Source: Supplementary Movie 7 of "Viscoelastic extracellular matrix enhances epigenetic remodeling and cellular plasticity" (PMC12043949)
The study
The authors grow primary ear fibroblasts from adult mice on RGD-coupled alginate gels whose stiffness and stress relaxation are set separately (elastic, slow relaxing or fast relaxing), and test how these properties affect the nucleus, chromatin and cell reprogramming.

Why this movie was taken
It is one of a set of six time-lapses of the nuclear lamina on 2 kPa gels, two for each gel type. This is the first of the two on fast-relaxing gel (ionically crosslinked; stress falls to half in about 200 s under constant deformation). The fibroblasts express GFP-tagged wild-type lamin A from a retroviral vector; green shows lamin A, a component of the nuclear lamina. One panel, one nucleus, fluorescence microscopy. 7 frames; printed clock 0 to 30 min, so about 5 min apart if evenly spaced. Scale bar 5 µm. Whether each frame is a single optical section or a projection is not stated.

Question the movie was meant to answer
How do the shape of the nucleus and the distribution of lamin A behave over time on this gel?

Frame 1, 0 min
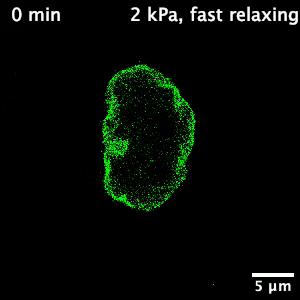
The lamina, a meshwork of intermediate filaments under the inner nuclear membrane, gives the fibroblast nucleus much of its stiffness. Lamin A is a main load-bearing component. LINC complexes couple it to the cytoskeleton, so actomyosin tension, built through integrins gripping the RGD sites, can pull on or compress the nucleus, while chromatin resists from inside. On a fast-relaxing gel, the matrix yields within minutes of being loaded, about the interval between these frames, so the forces reaching the lamina may be neither steady nor evenly spread. The movie asks whether the envelope holds its shape under those conditions.

This nucleus already has an irregular outline. It is about 17.7 by 11.3 µm, with indentations only 0.2–0.4 µm deep on both flanks and a bulge between two of them, rather than a smooth, taut oval. GFP-lamin A lines the whole rim with no obvious gap, but unevenly, and a patch reaches about 3 µm inward from the outer edge of one flank. That patch is probably an infolding of the envelope, though a local lamin accumulation or a wrinkle caught obliquely would look similar. Wrinkling suggests a slack lamina under low or uneven tension; in human myoblasts, wrinkled nuclei are commoner on soft 2 kPa substrates than on stiff ones (PMC11033523). However, lamin A overexpression can itself make nuclei lobed and folded (PMC9243388), and one frame cannot show whether these folds are stable.

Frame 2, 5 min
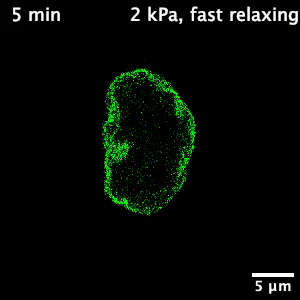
The nucleus holds its shape, with only slight local yielding of the lamina. On the flank opposite the inward patch, the shallow dent beside the shoulder near one pole loses roughly 0.1 µm of its depth, leaving a straighter outline. On the patch side, the notch between that pole and the patch keeps its depth, but its step looks steeper. Such small, unequal changes could reflect uneven local forces, probably from the cytoskeleton outside and chromatin inside, rather than general swelling or shrinkage: area changes by less than 1%. Total GFP-lamin A signal also falls by about a tenth, so a small change of focus or tilt could account for much of the contour change.

The lamin A-rich patch persists at the same size and moves about 0.5 µm along the long axis with the rest of the nucleus, so it belongs to the nucleus and lasts at least 5 minutes, as expected of an infolding, though a stable lamin aggregate would too. That shared shift could be nuclear movement or stage drift. The rim remains continuous, with no sign of rupture.

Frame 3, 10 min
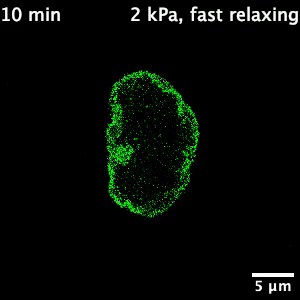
The envelope stays in its wrinkled form rather than steadily smoothing out. On the flank opposite the patch, the dent that had become shallower by 5 min regains perhaps half of the lost depth, close to where it was before; at a few hundredths of a micrometre, this barely exceeds measurement error. A short lamin A-rich strand runs inward from this dent and was already there at 5 min, so a crease probably persists beneath the outline. Overall length and width hardly change, so any bending is local, and a slight focus change could account for it.

The notch on the patch side is at least as deep and steep as at 5 min, about 0.4–0.5 µm, and a faint lamin A strand again loops inward behind the neighbouring bulge, so this crease is holding. The patch has now lasted 10 minutes at the same flank, although infolding and aggregate remain unresolved. Earlier work with GFP-tagged lamins found invaginations that were highly stable through interphase, but also lamin foci inside nuclei without envelope membrane (PMC9243388). The nucleus moves roughly 0.5 µm, mainly toward the bowed flank, but stage drift could do the same. The lamin A rim remains continuous.

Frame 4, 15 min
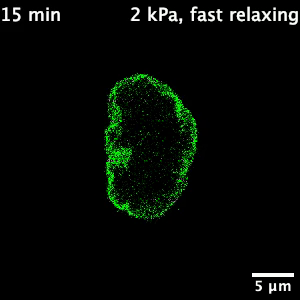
The envelope keeps its creases in place, with little further bending. On the patch side, the notch keeps its depth of about 0.5 µm but looks narrower, so the lamin A rim steps inward more abruptly to the eye, although the step is no steeper than at 10 min. On the opposite flank, the dent nearer the same pole stays only 0.1–0.2 µm deep beside its lamin A-rich strand. The two creases therefore show no joint tightening that would point to a load shared across the nucleus. Farther along that flank, the shoulder toward the other pole lies up to about 0.15 µm farther in; this is close to what a slight shift in focus could produce.

Length and width stay near 17.7 by 11.3 µm, which argues against overall shrinkage or stretching. The lamin A patch keeps its area, reach and position relative to the rim after 15 minutes, so neither unfolding nor dispersal is evident. That fits slow lamin exchange: in photobleached human cells, about 80% of GFP-lamin A at the nuclear periphery was immobile over roughly an hour (PMC539277). The nucleus shifts about 0.4 µm as a unit, by migration or stage drift, and its rim remains continuous.

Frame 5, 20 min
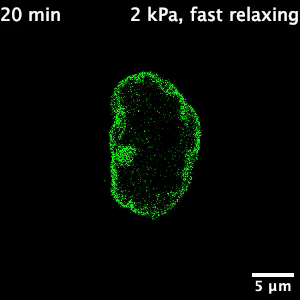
The crease on the patch side widens without deepening, so this envelope appears to be folded along lasting lines. The abrupt step at the notch opens into a broader concavity, from about 1.1 to 1.7 µm wide, as its two sides shift by up to 0.2 µm in opposite directions, while its depth stays near 0.5 µm. The lamin A strand behind the neighbouring bulge is clear again. Opposite, the dent near the same pole is no deeper, although its strand separates more clearly from the bowed rim. A local easing or sideways shift of load could broaden the notch, as a slack lamina would allow. However, the rim also looks thinner in places, so a slightly different focal plane could simply be resolving existing folds better.

The lamin A patch looks a little rounder but keeps its size and place against the rim, still without a visible cleft that would identify it as an infolding. Overall dimensions barely change, and the whole nucleus shifts about 0.5 µm, mainly toward the bowed flank, again by migration or drift.

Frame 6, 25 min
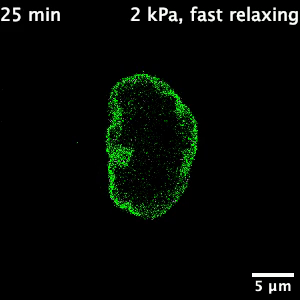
The folds are holding, so the envelope still looks creased along stable lines. On the patch side, the rim still steps inward at the notch by about the same depth, but the strand behind the neighbouring bulge looks fainter. On the opposite flank, the dent and its strand remain, yet the gap between strand and bowed rim looks slightly more filled with diffuse lamin A. Farther along that flank, a small step looks somewhat smoother. These differences in strand and gap are close to the noise, so a tilt or focus change could explain them as well as brief loading that has since eased.

The patch looks more angular but keeps its size and anchorage, favouring a lasting structure over a passing wrinkle. The nucleus stays near 17.7 by 11.3 µm with a continuous rim. It moves back about 0.4 µm toward the patch side, reversing its last shift, which argues against steady migration; drift or jostling by the cytoskeleton is more likely. It may also turn by about 1°, a small hint of true nuclear movement, since stage drift alone would not turn it.

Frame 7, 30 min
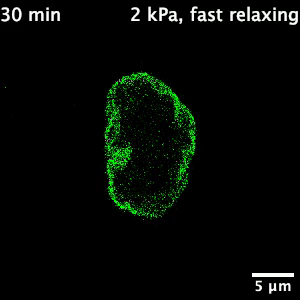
The notch on the patch side finally eases, the largest contour change of the movie. Its rim moves outward by about 0.3 µm, its depth falls from nearly 0.5 to just over 0.3 µm, and the rim runs straighter. A lamin A-rich strand still lies just behind it, so the crease probably persists under a smoother contour. On the opposite flank, the dent near the same pole stays about 0.1 µm deep, while the small step farther along becomes more distinct. One crease eases as another deepens, which fits local, shifting forces better than uniform swelling or squeezing. The nucleus also turns by about 1.4°, the pole nearer the notch swinging toward the patch side. Stage drift cannot produce such a turn, so the cytoskeleton may be moving the nucleus, but an accompanying tilt out of plane could alter both contours.

The lamin A patch has kept its place and size, near 8 µm², for 30 minutes, still unresolved between infolding and aggregate. The nucleus remains about 17.7 by 11.3 µm, with no clear break in its rim. Over the movie, this lamina stays wrinkled along the same creases and is nearly static, without rounding up or redistributing its lamin A wholesale. Whether the gel causes this requires many nuclei on each gel.

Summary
The lamina braces the nucleus against cytoskeletal forces from outside and chromatin from inside. In this fibroblast it starts out wrinkled (0 min), with indentations 0.2–0.4 µm deep on both flanks and a lamin A-rich patch reaching about 3 µm inward. Over 30 minutes the nucleus stays near 17.7 by 11.3 µm, its area changes by no more than about 2%, and its outline typically shifts by less than 0.1 µm between frames, only slightly above the noise. The dent opposite the patch loses about 0.1 µm of depth by 5 min and then changes little. The patch-side notch steepens by 5–10 min, narrows at 15 min, widens at 20 min without deepening, and becomes clearly shallower only at 30 min, when its rim moves out by about 0.3 µm. The nucleus also turns by almost 3°, mostly in the last 10 minutes, and shifts 0.2–0.5 µm per interval by cell movement or stage drift. Local actomyosin loads on a slack lamina could explain the small bends, but actin was not imaged, and tilts or focus changes could mimic them. The patch persists and the rim shows no clear break.

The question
Largely answered for this nucleus. On this gel it keeps its size and elongated form and remains irregular, with the same creases throughout. The 0 and 25 min frames show this stability best; the 25 and 30 min frames show the main exception, the easing notch. Lamin A stays concentrated at an uneven rim and in one lasting patch (compare 0 and 30 min), without wholesale redistribution; total signal falls by about a tenth by 5 min and then holds, so there is no progressive loss. In the companion movies, the typical outline change over 30 min is about 0.1 µm here, about 0.4 µm in the second fast-relaxing nucleus, about 0.3 µm on elastic gel and 0.6–0.7 µm on slow-relaxing gel, where folds are deepest and most changeable. That suggests a gel effect but cannot establish one: there are two movies per gel, the two fast-relaxing nuclei differ in size and behaviour, and focus and brightness also vary. The movie does not show when the wrinkles formed or what caused them; that needs more nuclei, 3D imaging and controls for lamin A overexpression.

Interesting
First, the inward lamin A patch keeps its place and area (7.5–8 µm²) for 30 minutes. It could be a nuclear envelope infolding or a lamin aggregate; I am confident it persists but not of its identity. Earlier work describes both highly stable invaginations and membrane-free lamin foci in cells expressing GFP-lamins (PMC9243388), and most GFP-lamin A at the nuclear periphery exchanges very slowly (PMC539277), so persistence does not decide between them. Z-stacks with an inner-membrane marker, or electron microscopy, would distinguish them.

Second, the creases stay at fixed sites, and a strand remains behind the patch-side notch as it becomes shallower at 30 min. The lamina may have weak lines that act as hinges, or be held there by LINC complexes or chromatin. Confidence that the creases persist is high; confidence in hinge-like bending is low, because most changes are near the noise. Faster 3D imaging with labelled actin, then myosin inhibition or LINC disruption, would test this.

Third, the nucleus turns almost 3°, and the largest turn (20–30 min) ends with the largest contour change, the easing notch. A cytoskeletal torque might cause both, but a tilt out of plane could too. Confidence in the turn is moderate to high, in the link low. Z-stacks with labelled microtubules and actin would test it.

